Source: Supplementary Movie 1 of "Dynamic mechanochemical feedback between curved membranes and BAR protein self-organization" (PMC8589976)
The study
The authors form a synthetic lipid bilayer on a thin stretchable silicone (PDMS) membrane, stretch and release it in a device on a spinning disk confocal microscope, and in other experiments add the BAR protein Amphiphysin. They combine this with physical modelling and with experiments in cells.

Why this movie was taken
It is part of the basic description of the cell-free system, showing the stretch-release step; no protein is mentioned for this movie. The bilayer (DOPC:DOPS:DOPA 3:2:1) carries 0.5 mol% of a rhodamine-labelled lipid, shown in grey. It was patterned through an electron microscopy grid: a fluid bilayer lies inside the hexagon and a lipid monolayer outside. The sample is slowly released from 5% strain to 0%. The fixed green outline marks the hexagon's initial, stretched size. Some frames are out of focus because the PDMS moves vertically and must be refocused. Single panel; printed clock 0 to 132 s, 83 frames (about 1.6 s apart if evenly spaced). Scale bar 5 µm.

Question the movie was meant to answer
What happens to the size of the pattern and to the appearance of the lipid bilayer as stretch is released, and when and where?

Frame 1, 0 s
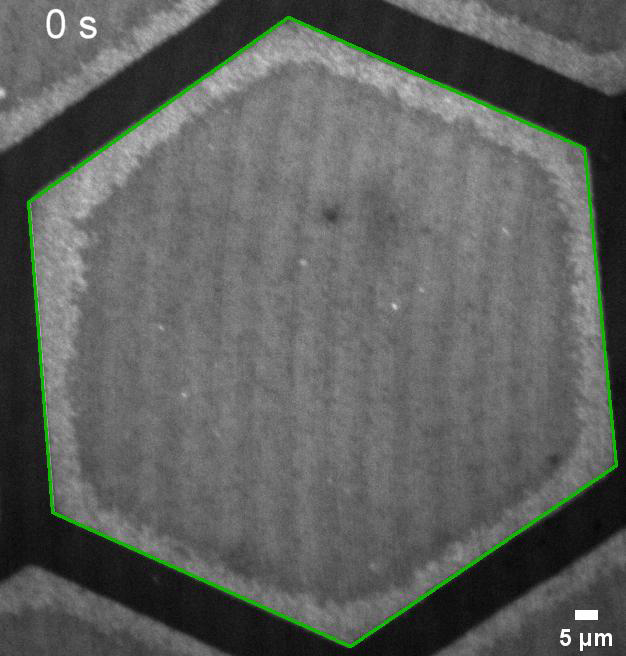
This is a fluid lipid bilayer, without proteins, resting on stretchable PDMS, a stripped-down stand-in for a plasma membrane coupled to a deformable support. Its neutral DOPC and anionic DOPS and DOPA diffuse laterally, and the rhodamine lipid reports how much labelled membrane lies at each place. Around each hexagonal bilayer, a lipid monolayer covers the PDMS and gives much less signal.

A bilayer bends easily but resists changes in area per lipid, and is known to rupture after only a few percent of areal stretch. When the support shrinks from 5% strain, the bilayer will therefore have more area than the flat surface can hold. It could slide past its borders, lose lipid, or bulge into buds or tubes. Cells released from a 6% stretch take the last route, storing the excess in membrane reservoirs 0.5–1 µm across (PMC4490354).

At 0 s the bilayer is still stretched, its edge matching the outline of a hexagon about 130 µm across. The interior is nearly uniform, so little excess membrane is stored in structures large enough to resolve. The few bright spots are probably adherent vesicles or pre-existing buds. The larger dark patches could be bilayer defects or shadows from outside the membrane. A brighter, ragged band lines the border, probably where extra lipid has accumulated, though the label alone cannot show how it is arranged.

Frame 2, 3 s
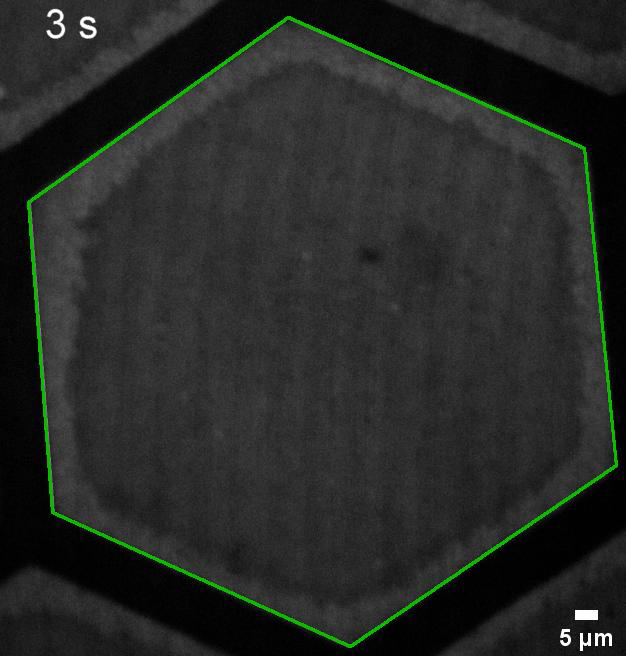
The bilayer has not visibly shrunk or reorganised yet: its edge still lies on the starting outline, and the border band keeps the same ragged inner contour. Any strain released so far is too small to see. The bilayer may be losing some tension, but a small excess of area could also sit in undulations below optical resolution.

The rhodamine signal drops at once in the bilayer, the border band, the monolayer and the neighbouring hexagons. Lipid leaving this patch would not dim them all, so this is most likely the PDMS moving out of focus. The fading of the small bright spots therefore does not show that they have been reabsorbed.

The main dark spot and the diffuse shadow beside it have shifted together by roughly 12 µm, while the surviving bright spots and the bilayer edge stayed put. They are therefore probably shadows from outside the membrane, not bilayer defects.

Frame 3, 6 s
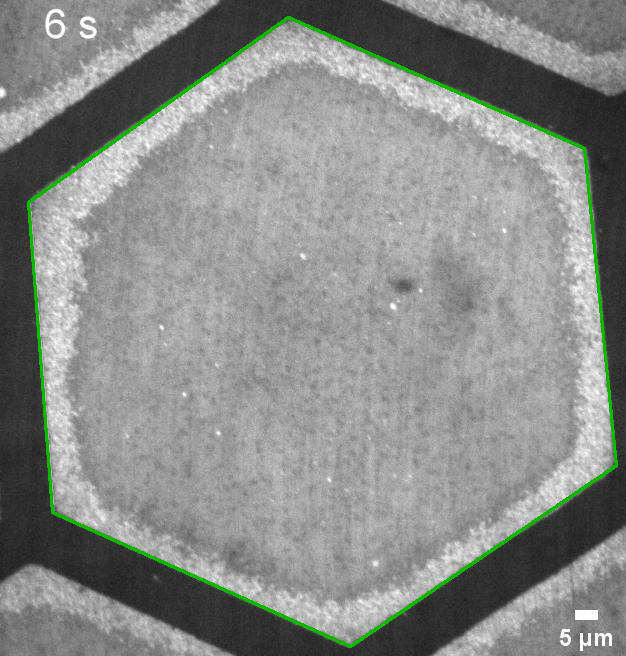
The bilayer is still essentially in its stretched state. Its edge lies along the starting outline on all sides, whereas full release from 5% should narrow a patch this size by about 6 µm. Any excess area so far must be small, probably taken up by falling tension or by undulations too fine to resolve.

The rhodamine signal recovers together in the bilayer, the border band, the surrounding monolayer and the neighbouring patches, confirming that the dimming at 3 s was lost focus, not lost lipid. The bright spots seen faintly then reappear within about 1 µm of the same places, so these vesicles or buds persisted. The others now visible cannot be called newly formed, since defocus could have hidden them.

The border band is finely granular, consistent with lipid packed into small structures, though their shape is unresolved. The dark spot and its companion shadow have moved again, by about 10 µm, past stationary bright spots, which supports their lying outside the membrane.

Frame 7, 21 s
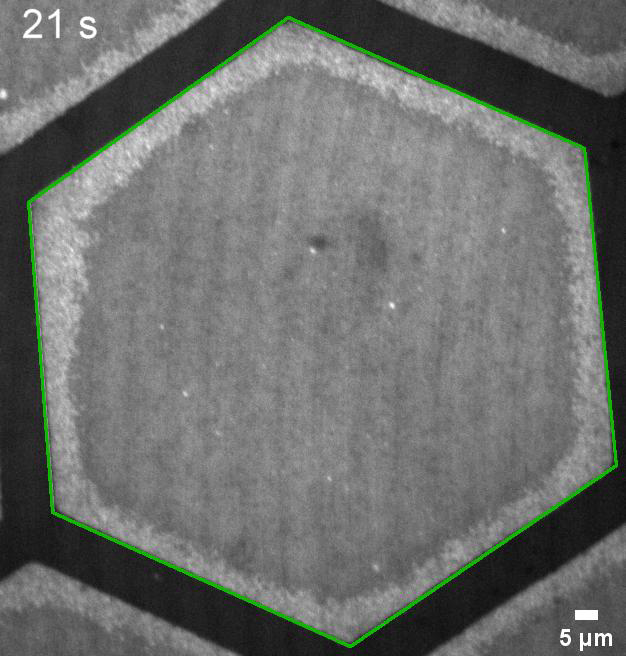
The PDMS is probably just beginning to shorten beneath the bilayer. A hairline gap now separates the bilayer edge from its stretched outline along parts of the border, and the neighbouring patches have moved inward by roughly half a micrometre. That suggests under 1% recoil, close to the measurement limit. The border band has kept its width and ragged inner contour, so the membrane has not visibly spread past its edge or retracted from it.

No new buds or tubes can be resolved. The small excess of area could still be absorbed by loss of tension or by undulations too fine to see. The later dimming and blurred border grain extend to neighbouring patches, so focus probably explains most of it rather than lipid loss.

Most bright spots hold position, but one near the patch centre moves about 2.5 µm, mostly by 18 s. It is probably a loosely attached vesicle, since uniform recoil would not move it alone.

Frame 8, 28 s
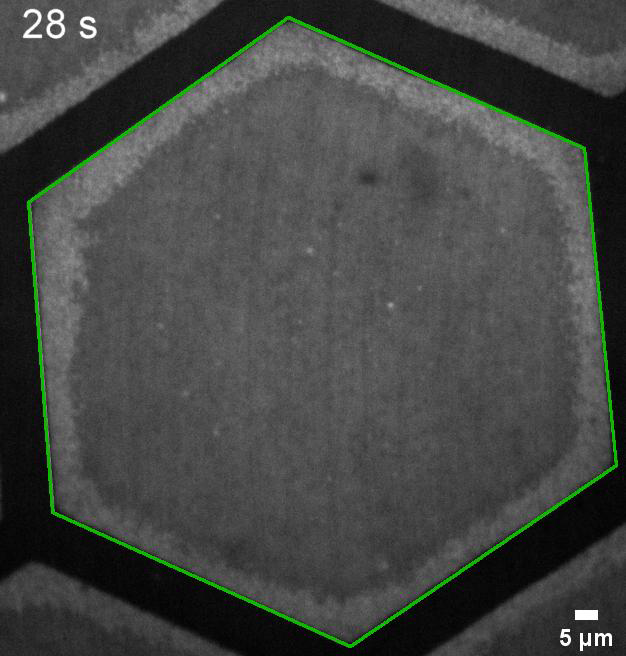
The bilayer shows no clear further shortening over these 7 s. Its edge still lies just inside the stretched outline, and the facing corners of the neighbouring patches hold position to within a few tenths of a micrometre. If release were steady across the movie, each edge would move only about 0.2 µm in this interval, so slow recoil could continue unseen. Any extra area gained is correspondingly small, and slackening tension or sub-resolution undulations could still absorb it.

The rhodamine signal falls in the bilayer, border band, monolayer and neighbouring patches together, while the vesicle-like spots blur and fade in place. This again points mainly to lost focus, not lipid loss, and it would also hide any small new buds. The border band keeps its width and ragged contour, so its lipid has not visibly spread inward.

One spot near the centre shifts about 1 µm while others barely move, consistent with a loosely held vesicle.

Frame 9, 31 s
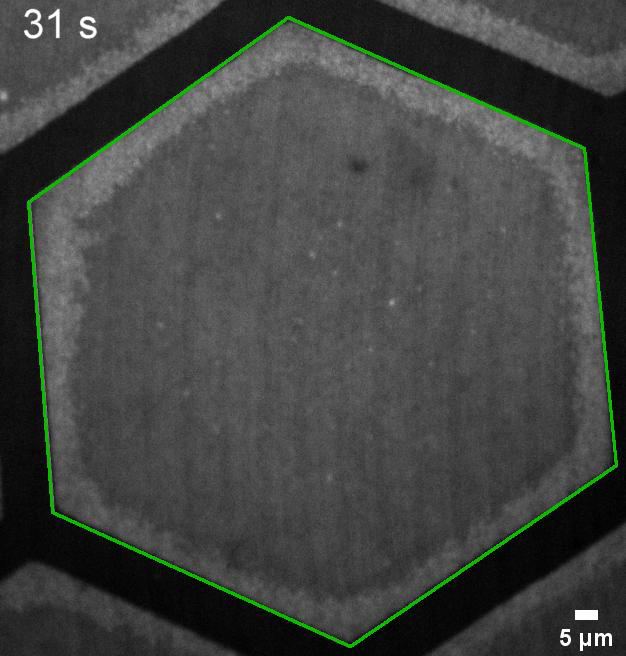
The bilayer still holds its shape, with no resolvable shortening over these 3 s. Its edge stays just inside the stretched outline, and neighbouring patches shift by no more than about 0.3 µm, near the measurement limit. The border band keeps its width and ragged inner contour, so the bilayer shows no sign of sliding past its boundary. Any newly freed area remains small enough for falling tension or unresolved undulations to absorb.

Several small bright spots near the centre stand out more clearly, but at least two were already faintly present at 28 s. Slightly better focus therefore explains them more simply than new budding.

The two brightest central spots move about 1.4 and 0.9 µm in different directions, while others nearby and toward the border barely move. The support's recoil would carry neighbouring spots together, so these are probably loosely tethered vesicles, or buds drifting with the fluid lipid.

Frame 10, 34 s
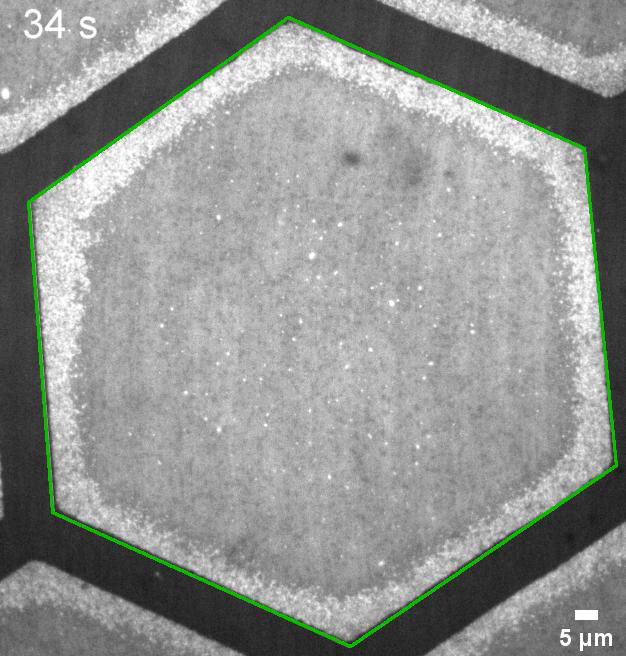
The bilayer has begun to store excess area in small bodies across its interior. The rhodamine signal rises sharply in the bilayer, border band, monolayer and neighbouring patches together, which is refocusing. In this view dozens of small bright spots dot the bilayer, about 40 clearly above background. Focus alone does not account for them: at 9–12 s the border grain and bilayer speckle were just as sharp, yet only about ten such spots stood out, and the site of most present spots was then blank or much fainter. Many have therefore probably appeared or brightened since then as buds, though the blur from 18 to 31 s hides exactly when. The two spots that had moved now hold within about 0.3 µm, and a few similar spots lie on the surrounding monolayer, so some may still be adherent vesicles.

The support recoils by only about 0.2% in these 3 s, but by about 1% in all since 6 s. Neighbouring patches, border band and bilayer interior contract by the same fraction, so the bilayer is carried by the PDMS without visible slip.

The border band again resolves into dense grains with a ragged inner fringe. Its lipid is probably packed in small structures that survived the blur, with no visible spreading into the bilayer.

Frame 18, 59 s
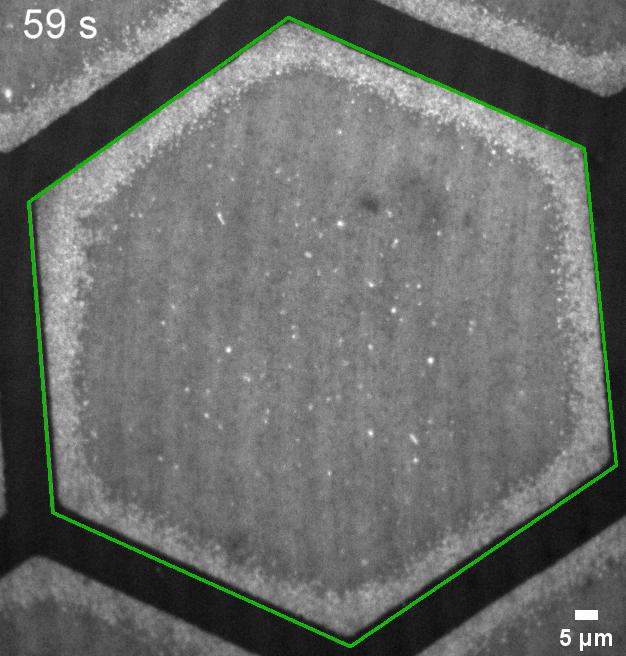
The bilayer is turning its excess area into a growing population of buds, and some of these lengthen into tubes. Bright bodies rise from about 40 at 34 s to about 75 by 55 s, while border grain stays equally sharp and the bilayer itself dims, so refocusing does not explain the increase.

One site just right of centre shows the sequence: a spot about 1 µm across at 37 s elongates step by step into a rod about 2.4 µm long at 59 s, and its signal above the bilayer rises roughly three- to fourfold. It keeps its place throughout, which fits membrane feeding into an anchored bud better than a drifting vesicle. Several other short rods, 2–2.5 µm long, are clear from 52–55 s, while many neighbours stay round, so growth is selective. Small beads also begin to stand out along the inner fringe of the border band.

The PDMS is now clearly shortening and carrying the bilayer with it. The gap inside the stretched outline widens along the lower borders, and the neighbouring patch below moves in by about 1.3 µm while those above barely move. This is about 0.8% further recoil in 25 s. The neighbouring patches, border band and interior contract equally, so no sliding past the edge is visible.

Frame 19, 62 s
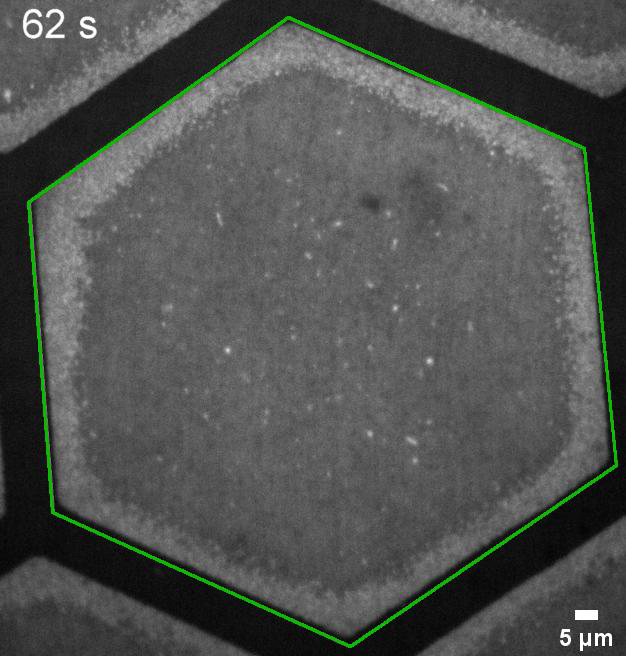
The support has barely shortened further in these 3 s: the bilayer edge and neighbouring patches hold position, and the border band keeps its width. The informative change is in the small structures on the bilayer, whose elongated shapes now look more like real tubes.

Two rods seen at 59 s, one at upper left and one at lower right, persist at nearly the same sites with similar lengths but altered tilt. A faint short streak at upper right becomes a distinct rod about 2.5 µm long, shifted by about 1 µm, even as the rest of the field dims. Rods point in different directions while nearby spots stay round, which argues against whole-field motion smear. They are probably flexible membrane tubes anchored at one end and swinging thermally in the fluid above, though individually moving vesicles remain possible.

Rhodamine falls in the bilayer, border and neighbouring patches together, and grain blurs, so lost focus explains the fading of many fainter spots better than reabsorption.

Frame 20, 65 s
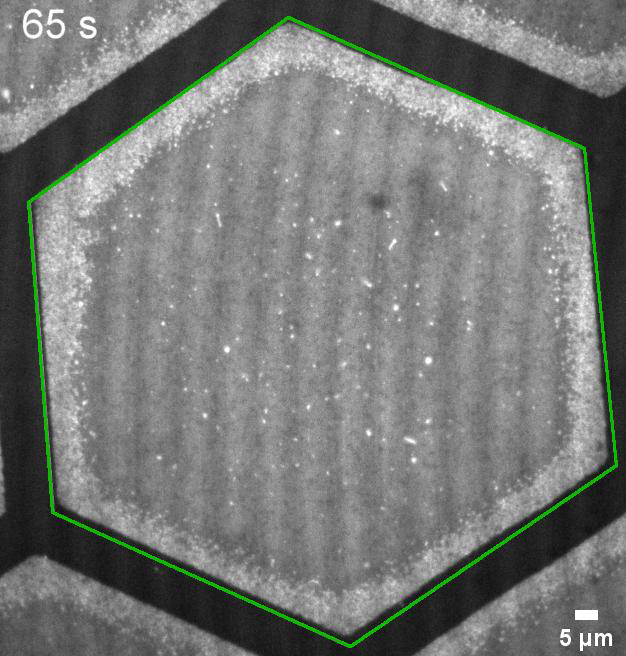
The clearer view supports the idea that the bilayer is storing excess area in tubes. At least five rods, mostly about 2–3 µm long, are sharp along their whole length at the same focus as the bilayer, so these tubes probably lie close to its surface. The upper-left and lower-right rods keep nearly the same place and length. The upper-right one turns by roughly 30°, and another just right of centre also changes tilt. Pivoting near a fixed site, beside spots that stay round, fits tubes anchored at one end and swinging thermally better than smeared, drifting vesicles.

A blurred spot near the centre now resolves as a short rod, either elongating or simply coming into focus. Refocusing likewise explains the many fainter spots and the border grain returning, since neighbouring patches sharpen too. The vertical bands are probably a scanning artefact, not lipid domains.

The support barely recoils: spots shift about 0.2–0.3 µm, and the border band keeps its width, with no visible sliding of the membrane.

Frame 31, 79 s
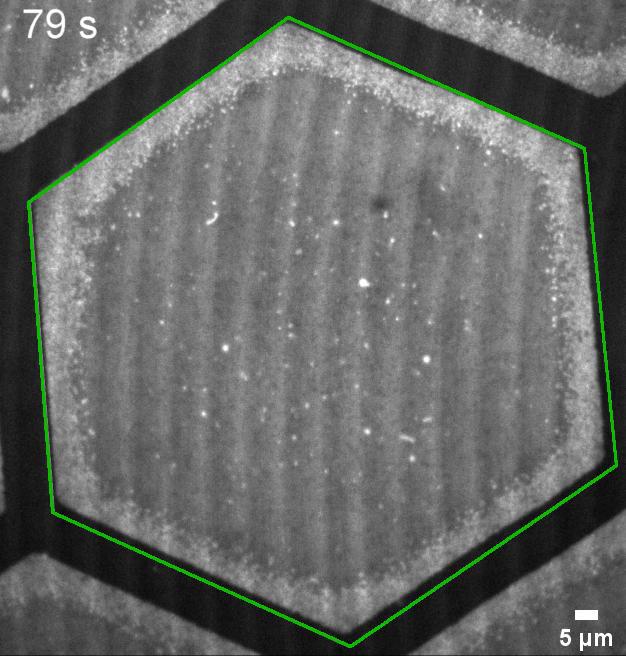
The membrane stored near the centre is changing shape while the support keeps recoiling slowly. A rod just right of centre lengthens to almost 4 µm by 70 s and keeps its place until 74 s, then within one second, by 75 s, becomes a compact, brighter body about 2 µm across at the same site. It is still there at 79 s although the field has dimmed. Its total signal above the bilayer is similar before and after, apart from a modest rise, so the tube has probably rounded up into a bud rather than been joined by a large vesicle: as tension falls, a wider shape costs less bending energy for the same area. Clipped bright points limit that comparison. A tube tipping upright could look similar, but would have to stay upright for about 4 s.

The upper-left rod now curves into a hook, strong support for a flexible tube. The lower-right one changes tilt but persists, so rounding is selective. Lost focus may explain other rods fading.

Spots toward the lower and right borders shift inward by about 0.4–0.7 µm, those near the top barely, consistent with about 0.4% shrinkage of the PDMS. The border band keeps its width.

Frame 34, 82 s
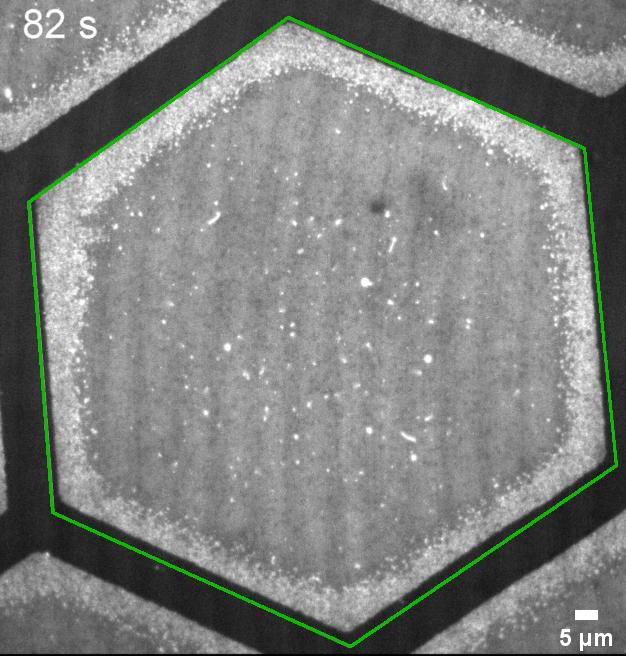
The bilayer is keeping its stored membrane in two forms, flexible tubes and at least one compact bud. The body that rounded up just right of the centre stays compact and bright at its site, now for about 7 s, and bears a small side lobe. That makes a tube briefly tipping upright less likely, and fits a bud, perhaps with a short tube stub.

The tubes still flex. The upper-left one nearly straightens from its hook, while the lower-right one bows gently, each keeping a length of about 3 µm. Two more are clear from 80 s, above the bud and at upper right, where only compact spots were seen at 79 s. Bilayer, border and neighbouring patches all brighten and sharpen together, so refocusing or reorientation could have revealed them, and rapid elongation is unproven.

Most spots and the neighbouring patches shift together by about 0.5 µm. This is mainly drift of the PDMS, with no resolvable extra shortening, and the border band keeps its width.

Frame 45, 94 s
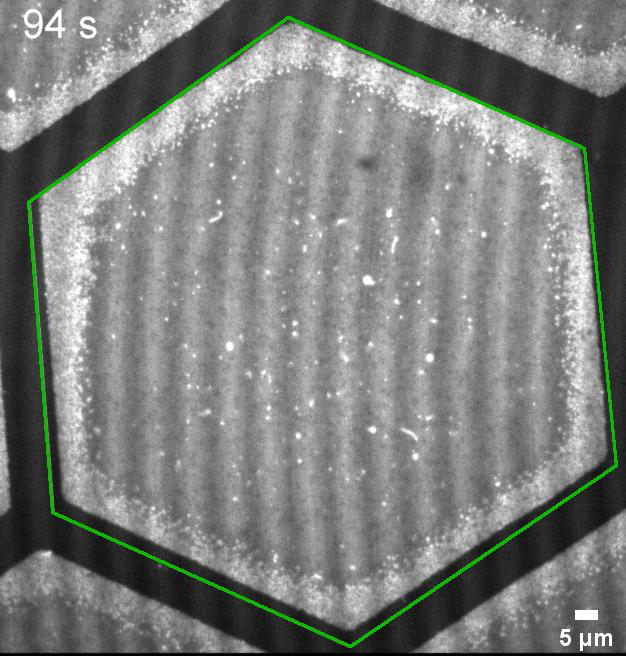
The PDMS keeps recoiling and carries the bilayer with it. The left edge has moved inward by roughly 0.8 µm, central spots by about 0.5 µm the same way, and the right edge much less. This gradient points to about 0.35% shortening plus drift, since drift alone would shift everything equally. Neighbouring patches, border band and interior shrink by the same fraction, so the membrane shows no sign of sliding over its support.

The stored membrane keeps both its forms and keeps moving. The bud right of centre stays compact, now for about 19 s, which strengthens the case for stable rounding. Three tubes persist while bending, and the lower-right one curves more strongly. Toward the lower left, a short tilted body at 84–85 s becomes a bright, flat rod about 2 µm long from 86 to 89 s, then is short and tilted again at the same site by 91 s and faint by 94 s. It therefore neither arrives nor leaves, and is most simply a tube anchored there, swinging in and out of the focal plane.

The stronger bands cross the neighbouring patches too, so they do not indicate lipid sorting.

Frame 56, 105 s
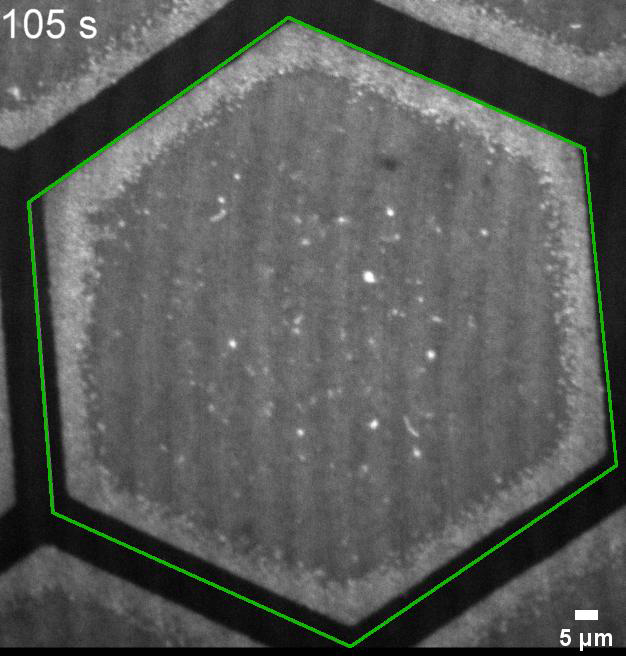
The PDMS recoils more clearly here, in two directions at once. The lower border moves up by about 1.2 µm while the top barely shifts, and the left edge and a patch to the right approach each other. Membrane spots follow this gradient, so it is shrinkage rather than drift, roughly 1%. Much of it comes in the last 2 s, so release may be stepwise. The border band keeps its width, with no visible slip.

Excess membrane remains in both tubes and buds. The bud right of centre stays compact for about 30 s. The lower-right tube swings to a steeper angle, and the upper-left one persists. Between 96 and 103 s, short rods appear at the left and upper right, some lasting several seconds: possibly new tubes, or existing ones or vesicles changing orientation.

At 105 s bilayer, border and neighbouring patches dim and blur together, so missing rods and faint spots reflect lost focus more than reabsorption.

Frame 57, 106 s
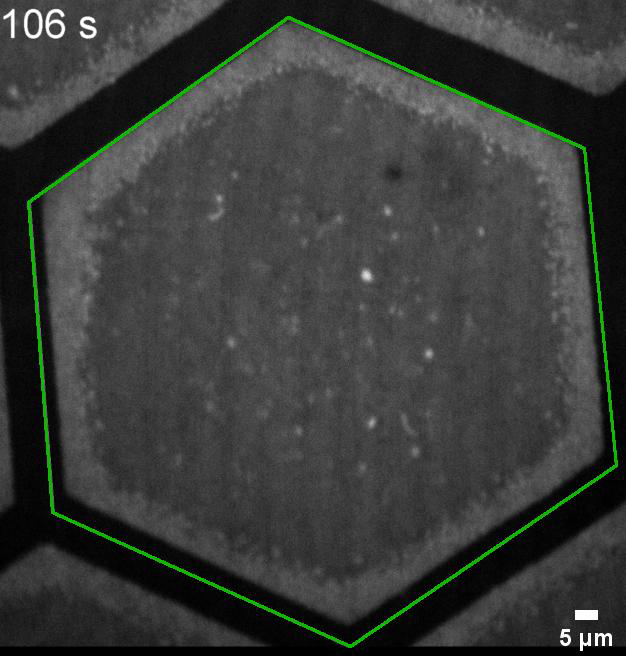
The support mainly drifts sideways in this single step. Membrane spots shift together by about 0.5–0.6 µm, and the neighbouring patches move the same way. The right edge moves a little more than the left, so a few tenths of a percent of further recoil is possible but near the measurement limit. The border band travels with the patch at unchanged width, so the bilayer still seems carried by the PDMS without visible slip.

The stored membrane persists in both shapes. The bud right of centre stays compact, as it has since about 75 s, and the lower-right tube keeps its bend. The upper-left tube curls into a hook whose upper end now reaches toward a neighbouring spot, as expected if it is flexible and swinging thermally. A faint streak several micrometres long trails from a spot above the centre, perhaps a tube lying down into focus, though one dim frame cannot establish growth.

Rhodamine dims in the bilayer, border and neighbouring patches together, so defocus explains the lost faint spots better than reabsorption.

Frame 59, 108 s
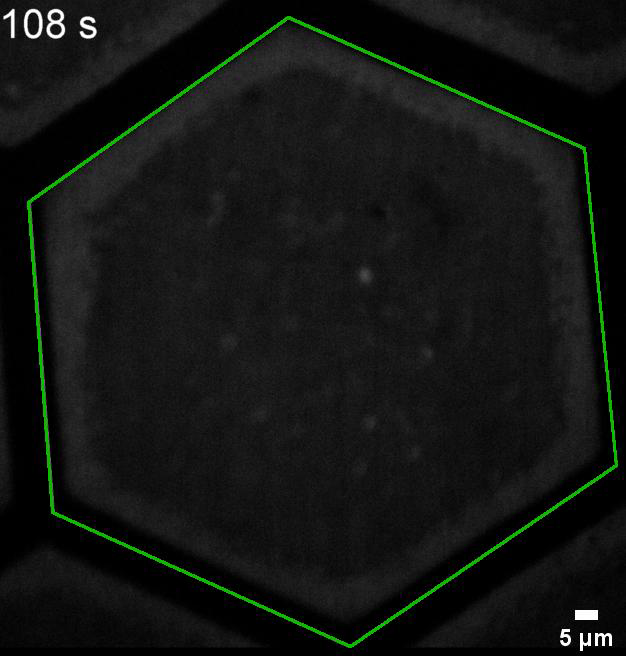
The bilayer keeps its stored membrane while the PDMS slips quickly out of focus. Rhodamine falls steeply over two steps in the bilayer, border band and neighbouring patches alike, and the border grain blurs. Focus explains this far better than lipid loss or reabsorption of buds and tubes. The remaining spots shift by no more than about 0.5 µm, so any further recoil is too small to separate from drift, and the border band still shows no visible slip.

The bud right of centre remains compact and is now the clearest structure, probably because it holds the most labelled membrane. The upper-left tube keeps its hook at 107 s, then looks straighter and tilted at 108 s, consistent with continued flexing. The lower-right tube keeps its bend at 107 s before almost fading out. A short upright streak left of centre shows clearly only at 107 s, perhaps a tube swinging through focus. The long streak seen at 106 s weakens, so its growth remains unsupported.

